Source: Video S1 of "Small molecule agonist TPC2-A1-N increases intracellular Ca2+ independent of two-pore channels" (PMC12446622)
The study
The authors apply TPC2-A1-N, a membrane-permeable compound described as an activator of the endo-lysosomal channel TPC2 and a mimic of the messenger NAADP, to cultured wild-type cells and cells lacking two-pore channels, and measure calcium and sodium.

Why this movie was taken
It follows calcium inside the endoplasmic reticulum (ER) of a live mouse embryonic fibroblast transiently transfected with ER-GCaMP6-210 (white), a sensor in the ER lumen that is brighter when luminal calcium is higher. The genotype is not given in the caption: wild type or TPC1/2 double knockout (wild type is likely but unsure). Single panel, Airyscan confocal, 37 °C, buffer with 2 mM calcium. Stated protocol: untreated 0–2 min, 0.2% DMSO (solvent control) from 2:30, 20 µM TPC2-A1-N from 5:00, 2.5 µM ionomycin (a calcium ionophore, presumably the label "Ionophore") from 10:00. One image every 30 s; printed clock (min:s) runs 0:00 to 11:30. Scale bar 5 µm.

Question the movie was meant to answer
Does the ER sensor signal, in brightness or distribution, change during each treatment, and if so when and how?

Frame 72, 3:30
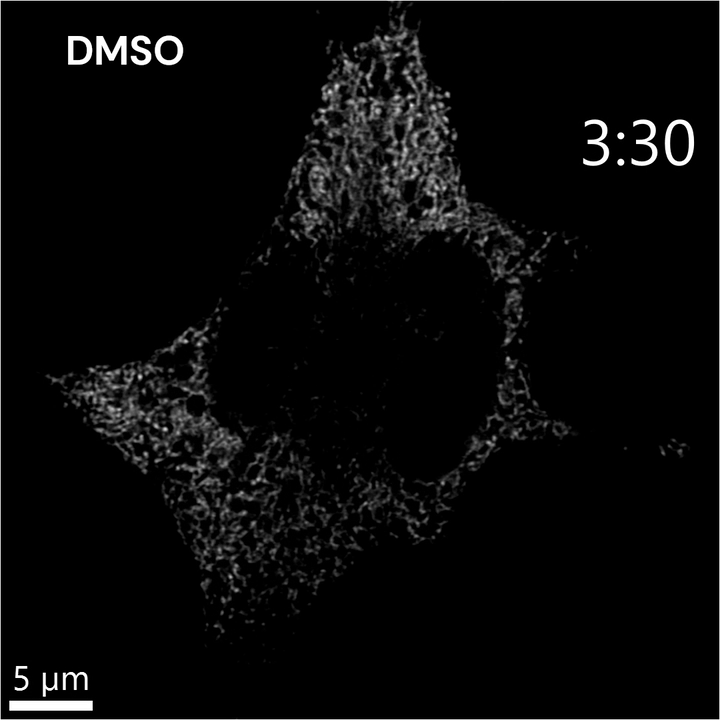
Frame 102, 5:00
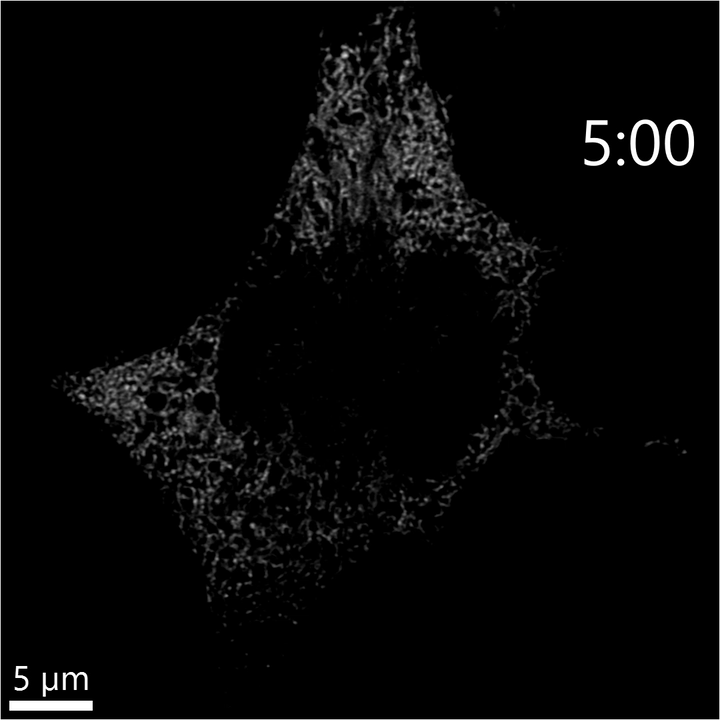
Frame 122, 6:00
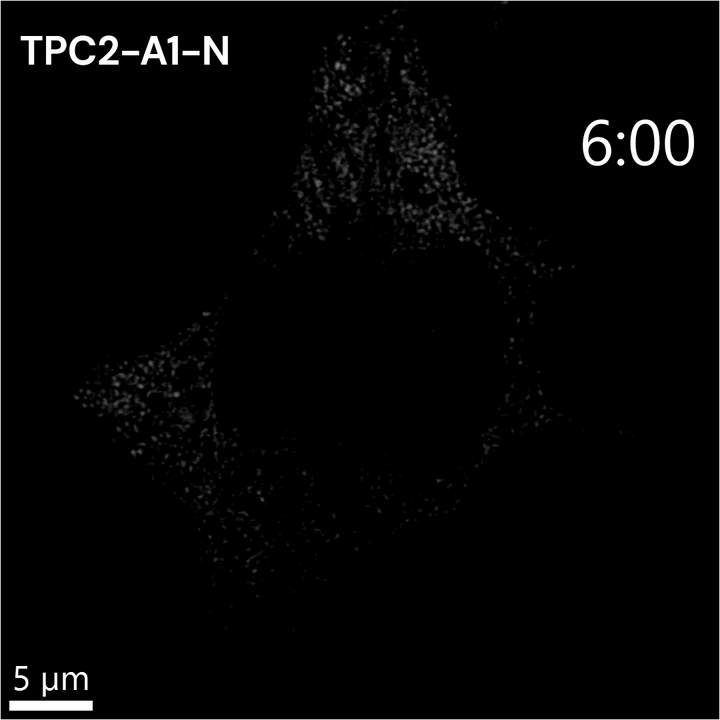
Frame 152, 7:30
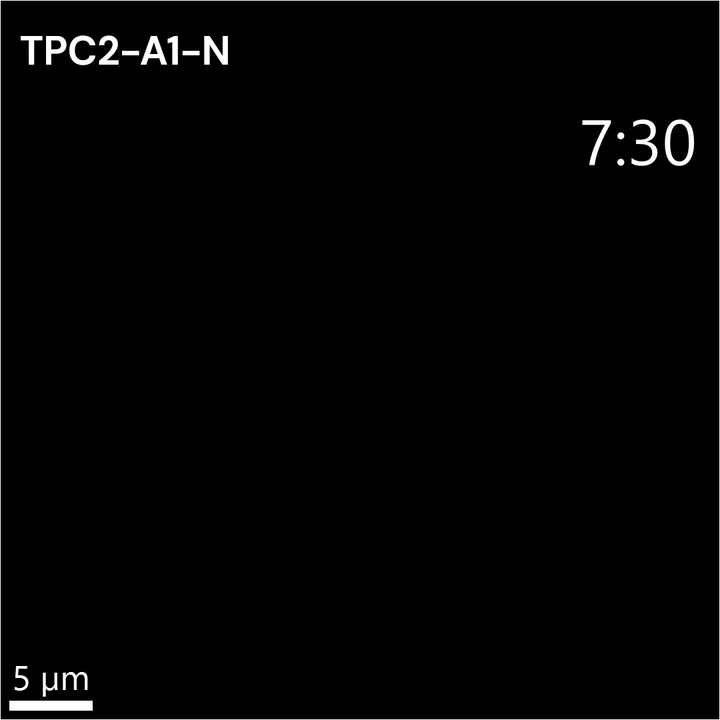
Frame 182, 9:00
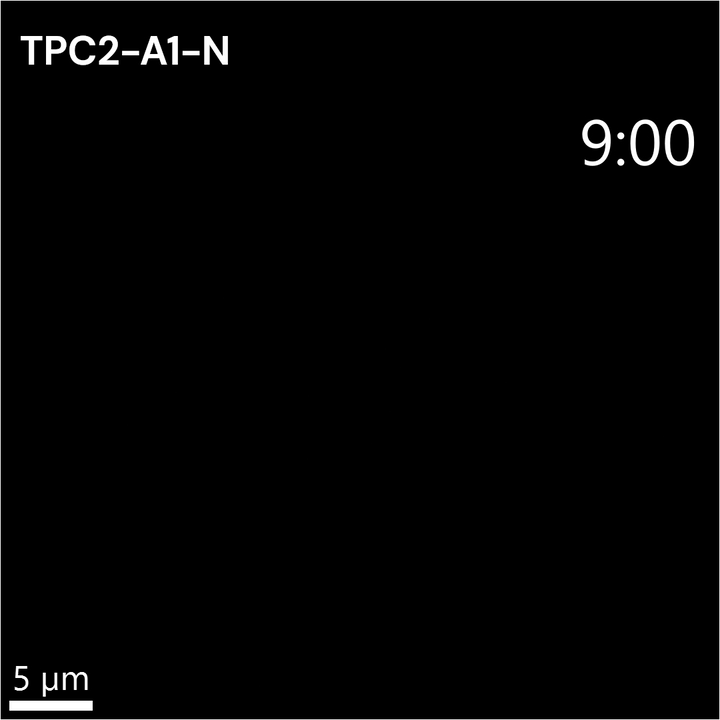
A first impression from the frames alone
ER tubules bead and appear to fragment within 30–60 s of TPC2-A1-N, while signal is still fairly bright. Seen: at 5:00 the upper-right corner is a connected polygonal network with three-way junctions. At 5:30 it is short rods and beads while the arm is still largely connected, and at 6:00 separate dots prevail. Known: high cytosolic calcium can fragment ER in other cells. Inference: a real shape change may begin before the store is empty, and earliest where the network is sparse. This is unexplained by a pure calcium readout and could reflect cytosolic calcium, swelling or a direct membrane action of the compound. Dim links dropping below the display floor could exaggerate it.

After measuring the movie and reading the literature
ER tubes look beaded as calcium store empties
In two of four cells the ER network looks more broken into rods and dots within 30 to 90 seconds of adding TPC2-A1-N than equal dimming gives in the other two, but the dye fades with calcium, so real breakage of the tubes is untested.

The ER normally forms one connected net of tubules. The first reader saw it turn to rods at 5:30 and dots at 6:00 after TPC2-A1-N and suggested a shape change before the store is empty. What cannot be tested comes first: with only a calcium-dependent luminal dye, neither tube breakage nor its cause can be shown.

The appearance is there, but in one cell and three images, because each time point is one picture repeated. Brightness falls from 19.6 at 4:30 to 13.1 at 5:30 and 4.1 at 6:00, on a display already clipped to black. Dimmed pre-drug images also look like rods, so part of the finding is display.

I therefore compared shape at equal thresholded area. In the right rim, roundness and free ends at 6:00 exceed all ten pre-drug images (0.50 vs 0.41; 44 vs 31.5); 5:30 is borderline. Over the whole cell, at one pixel size and with 10% expected by chance, 10 of 26 tiles exceed their own pre-drug range for free ends at 5:30 and 12 of 19 at 6:00; rounding is only 2 of 26 and then 6 of 19. So short pieces may come first and beads later. S3 behaves similarly (21 of 66, then 21 of 53). At similar dimness S2 gives 5 of 27 and S4 2 to 5 of 17 to 19. S2 does shift once very dim (8 of 18), which speaks for a dimness effect. Thus 2 of 4 cells, the two that empty fast, show a change beyond matched dimness. They are also the wild-type pair, so genotype and speed cannot be separated.

When ionomycin restores signal, S1 and S3 return as round vesicles and S2 as a network. Reading the early pieces as the start of that vesiculation is inference, because the cell is black in between.

I conclude that a modest redistribution by 6:00 is somewhat more likely than not. A change at 5:30 is possible; rim before arm and breakage of the lumen are not established. By 6:00 the signal is about a fifth, so "before the store is empty" holds only loosely.

The paper reports calcium only; Figure 5E shows 5:30 but skips 6:00; Fig. S10 could not be displayed. Calcium-linked ER fission is known in neurons, where ionomycin but not thapsigargin causes it. This is a possible new trigger for a known change. An inert ER marker in the first minute of drug would decide it.

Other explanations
1. Display floor and dimming only (about 40%). For: over 75% of pixels are exactly zero pre-drug; dimmed pre-drug frames look rod-like; S2 shifts when very dim. Against: the 6:00 rim dots and tip are not reproduced by dimming; S4 and S2 at matched threshold stay near chance after scale matching.
2. Weak signal plus Airyscan processing grain (overlaps rival 1; alone about 20%). For: beading rises with dimness in S1, S3 and weakly S2. Against: noise model fails to reproduce it, and strong noise would speckle 15-17% of the background whereas the real background is 0.0000 at 6:00. Limit: noise was added after processing, not to raw data.
3. Cytosolic calcium rise causing ER fission (about 20% as the cause). For: known with ionomycin in neurons; the two cells that empty fastest bead. Against: in neurons thapsigargin depletion caused no fission and ionomycin needed NMDA receptors. Untested here.
4. Direct membrane action or swelling by the compound (about 10%). Against: S2 and S4 had the same 20 µM with little or no beading. Untested directly.
5. Focus drift or normal ER motion (about 10%). For: the rim rearranges in every 30 s image; 6/27 tiles already exceed for ends at 5:00. Against: 10 pre-drug images define the null and 6:00 exceeds it.
6. TPC dependence (S1, S3 WT; S2, S4 KO): 2 versus 2 cells, wholly confounded with depletion speed; cannot be judged.

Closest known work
PMC2668765 (opened by passages; nearest): NMDA or ionomycin fragments the ER of hippocampal neurons into vesicles, shown by imaging, FRAP and EM, reversible. Same: fast tubule-to-vesicle change with calcium entry. Differs: neurons, continuity actually tested, NMDA receptor needed, thapsigargin had no effect. Left as new: a possible early beading in fibroblasts after TPC2-A1-N, 2 of 4 cells.
PMC6876568 (opened by passages): reticulon-driven constriction and fission of tubules; cites reversible ER fragmentation in other cells, including Subramanian & Meyer 1997, "Calcium-induced restructuring of nuclear envelope and endoplasmic reticulum calcium stores" (title only; not opened).
PMC5021524 (search listing only): atlastin/reticulon imbalance fragments ER.
PMC12446622 (source, opened): same movies, calcium read-out only.
No paper on ER shape after TPC2-A1-N appeared in searches.

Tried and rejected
- Early whole-cell topology tables were contaminated by overlay text or border and are not used; a check replaced them.
- Whole-cell component size (weighted area) was too variable and showed no clear change.
- Brightness-binned tiles mixed different tiles; within-tile change replaced them, and a check repeated this at one pixel size because S4 was shown larger (bars 82, 68, 68 and 100 px).
- In the unscaled run S2 also shifted when dim (threshold 2-8: +0.07 to +0.13 roundness, +4.8 to +7.6 ends), which counts against a clean split between fast and slow cells.
- The dark interval was gained 20x: nothing but a few dots at 6:30 and 10:00, so 6:00 beads cannot be followed to the 10:30 vesicles.

